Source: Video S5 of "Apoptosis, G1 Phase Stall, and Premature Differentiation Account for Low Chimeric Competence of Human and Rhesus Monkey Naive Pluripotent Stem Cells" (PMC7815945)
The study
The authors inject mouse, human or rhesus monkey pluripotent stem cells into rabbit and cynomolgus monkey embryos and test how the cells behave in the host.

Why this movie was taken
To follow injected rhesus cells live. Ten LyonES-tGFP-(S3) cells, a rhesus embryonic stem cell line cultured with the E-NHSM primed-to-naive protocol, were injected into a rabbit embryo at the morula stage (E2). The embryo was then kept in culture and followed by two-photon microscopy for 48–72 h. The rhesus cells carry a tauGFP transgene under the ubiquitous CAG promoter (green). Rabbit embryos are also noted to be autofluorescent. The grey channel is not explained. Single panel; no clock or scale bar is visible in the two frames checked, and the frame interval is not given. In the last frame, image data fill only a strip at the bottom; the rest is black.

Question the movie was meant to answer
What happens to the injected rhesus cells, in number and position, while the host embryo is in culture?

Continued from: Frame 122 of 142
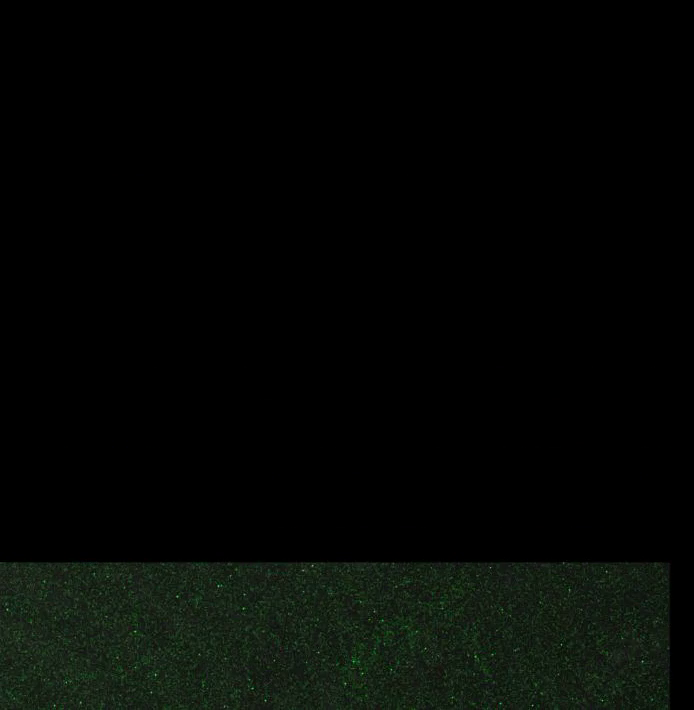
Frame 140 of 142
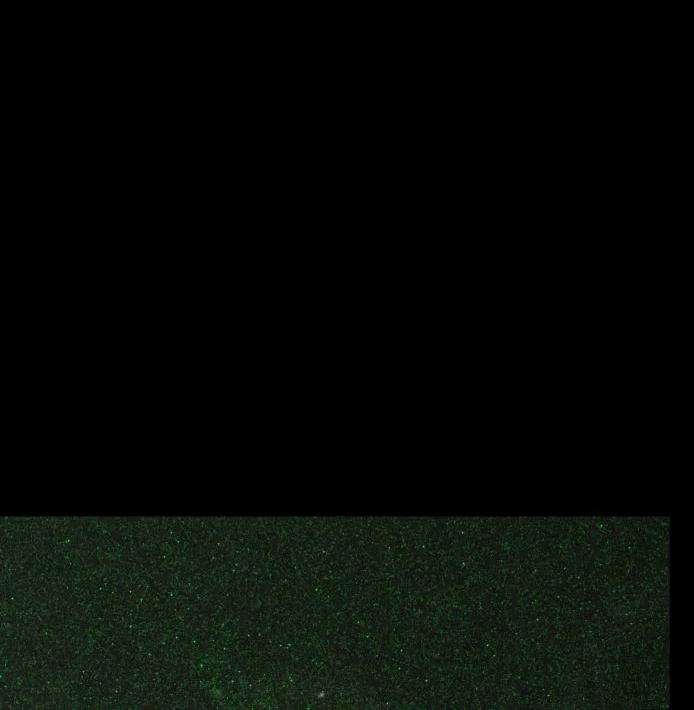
The state of the host blastocyst cannot be read here, because no continuous trophectoderm wall or cavity is visible. After the imaged strip widens at frame 124, two small grey clumps appear at its edge, at first with a faint curved trace between them. They keep nearly the same spacing to frame 140, so both probably sit on one structure, such as host wall, zona or debris on the dish. Nothing shows further expansion or collapse.

The diffuse GFP-channel haze seen at frame 122 persists and changes position, at times as a short curved band, lying close to the grey clumps by frames 136-140. It lay outside the host wall when that was last in view, but with no wall here its position relative to the host is uncertain. Its persistence makes an out-of-focus object more likely than noise alone; rhesus cells, drifting autofluorescent host material or the coat could all produce it. It never resolves into a cell or countable group, so this interval gives no evidence of rhesus cell division, death or integration into the inner cell mass.

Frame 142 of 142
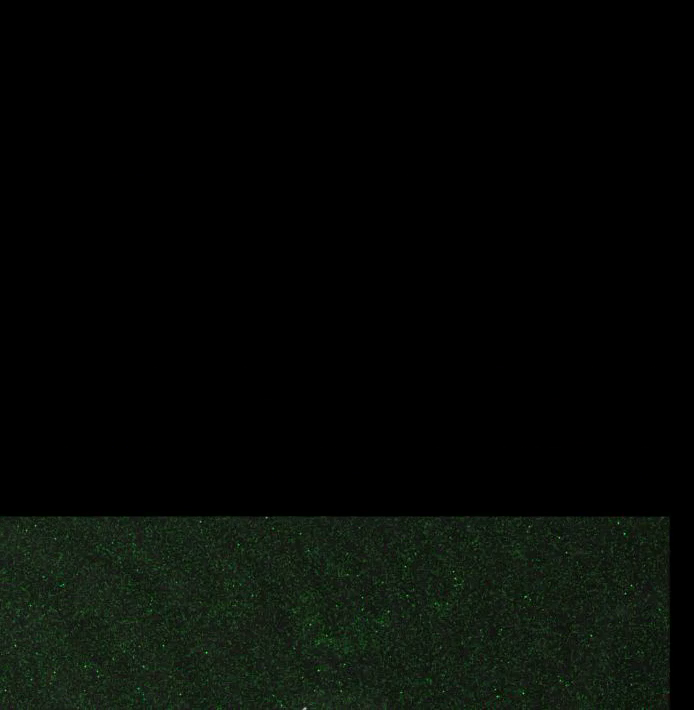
The host blastocyst ends the film out of view: no trophectoderm wall or cavity can be recognised, so its final state is unknown. The two grey clumps move toward the image edge and one is lost by frame 142. The diffuse GFP-channel haze lies between them at frame 141, then sits farther into the imaged strip as the remaining clump moves out. The haze and clumps are therefore probably not fixed side by side on one structure. Separate drifting material would explain this, as would a rolling embryo with the two at different depths. The haze has no cell outline and could be out-of-focus rhesus cells or autofluorescent host material.

Across the film, the host cavitated, hatched and expanded, while no growing GFP-positive population appeared. The few candidates, mostly left in the zona with one inside the host, did not clearly multiply. This suggests poor expansion and at most rare incorporation, but a single plane, weak signal and lost field cannot show whether the rhesus cells died, stopped dividing or left view.

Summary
A rabbit morula becomes a blastocyst when its outer cells seal into trophectoderm and pump sodium inward, drawing water into a cavity; injected cells must adhere to inner cells to join the inner cell mass. The frame interval is not given, so times are frame numbers; if the film spans the stated 48-72 h, one frame is roughly 20-30 min.

The host stays a solid morula through frame 25, swells fastest around frames 31-38, then shrinks by 12% in one frame as material is extruded, and has a clear cavity by frame 43. It squeezes through an opening in its coat (frames 43-47) and is largely out by about frame 56. From then to frame 104 the trophectoderm thins and stretches while the blastocyst repeatedly shrinks and refills, probably by leaking and resealing. Its diameter peaks near three times that of the starting morula (frame 86) and is about two and a half times at frame 104. The wall is mostly out of view after frame 110, apart from frames 117-121, so its final state is unknown.

Few GFP-channel candidates appear. Most lie in the emptied coat, one lies within the host outline, and none clearly multiplies.

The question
The movie answers this only partly. No expanding population of GFP-positive rhesus cells appears in the imaged host. In companion films with the same line (Videos S2 to S4), bright GFP groups are obvious from the first frame, so here most of the ten cells were probably out of plane, dim or lost early. One candidate lies at the host's edge at frames 25-43 and stays in the coat when the embryo leaves (frames 47-78). It may be excluded rhesus cells, but a similar patch forms on the coat in Video S3 while bright rhesus cells lie elsewhere, so host or coat autofluorescence is at least as likely. A weaker candidate lies within the blastocyst outline at frames 87-102, possibly in an inner cell mass; its GFP-channel signal exceeds that of equally grey host clumps and then fades, which would fit a few weak or dying rhesus cells without proving it. The movie suggests poor expansion and rare incorporation at most. It gives no cell count: depth is missing and the host is lost late. Death, arrest, silencing and leaving view cannot be separated, although unmodified human pluripotent cells injected into rabbit blastocysts are known to be prone to apoptosis (PMC6220315).

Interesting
1. Cell-sized clumps remain in the coat after hatching (frames 47-78). The host may sort out poorly adhering rhesus cells, or they may be extruded host blastomeres or autofluorescent coat material. I am confident they were left behind, but not of their identity. Species-specific DNA tests on recovered coats, uninjected control films, and E-cadherin and cleaved caspase-3 staining would help.

2. The blastocyst repeatedly contracts and refills (frames 38-105), losing up to a fifth of its diameter in one frame (76-77). Junction leaks under rising pressure could cause this. I am fairly sure of the larger cycles, less of single-frame recoveries (frames 93, 100 and 105), where a shifted section may contribute. Volumetric imaging with a fluorescent dextran in the medium, and ouabain to block pumping, would test it.

3. Material leaves the coat in the same frame as the first collapse (frame 39), and the embryo later exits near that material. The injection hole may set the leak and the exit; the link to the hole is a guess. Marking the puncture and comparing sham-injected with intact embryos would test it.

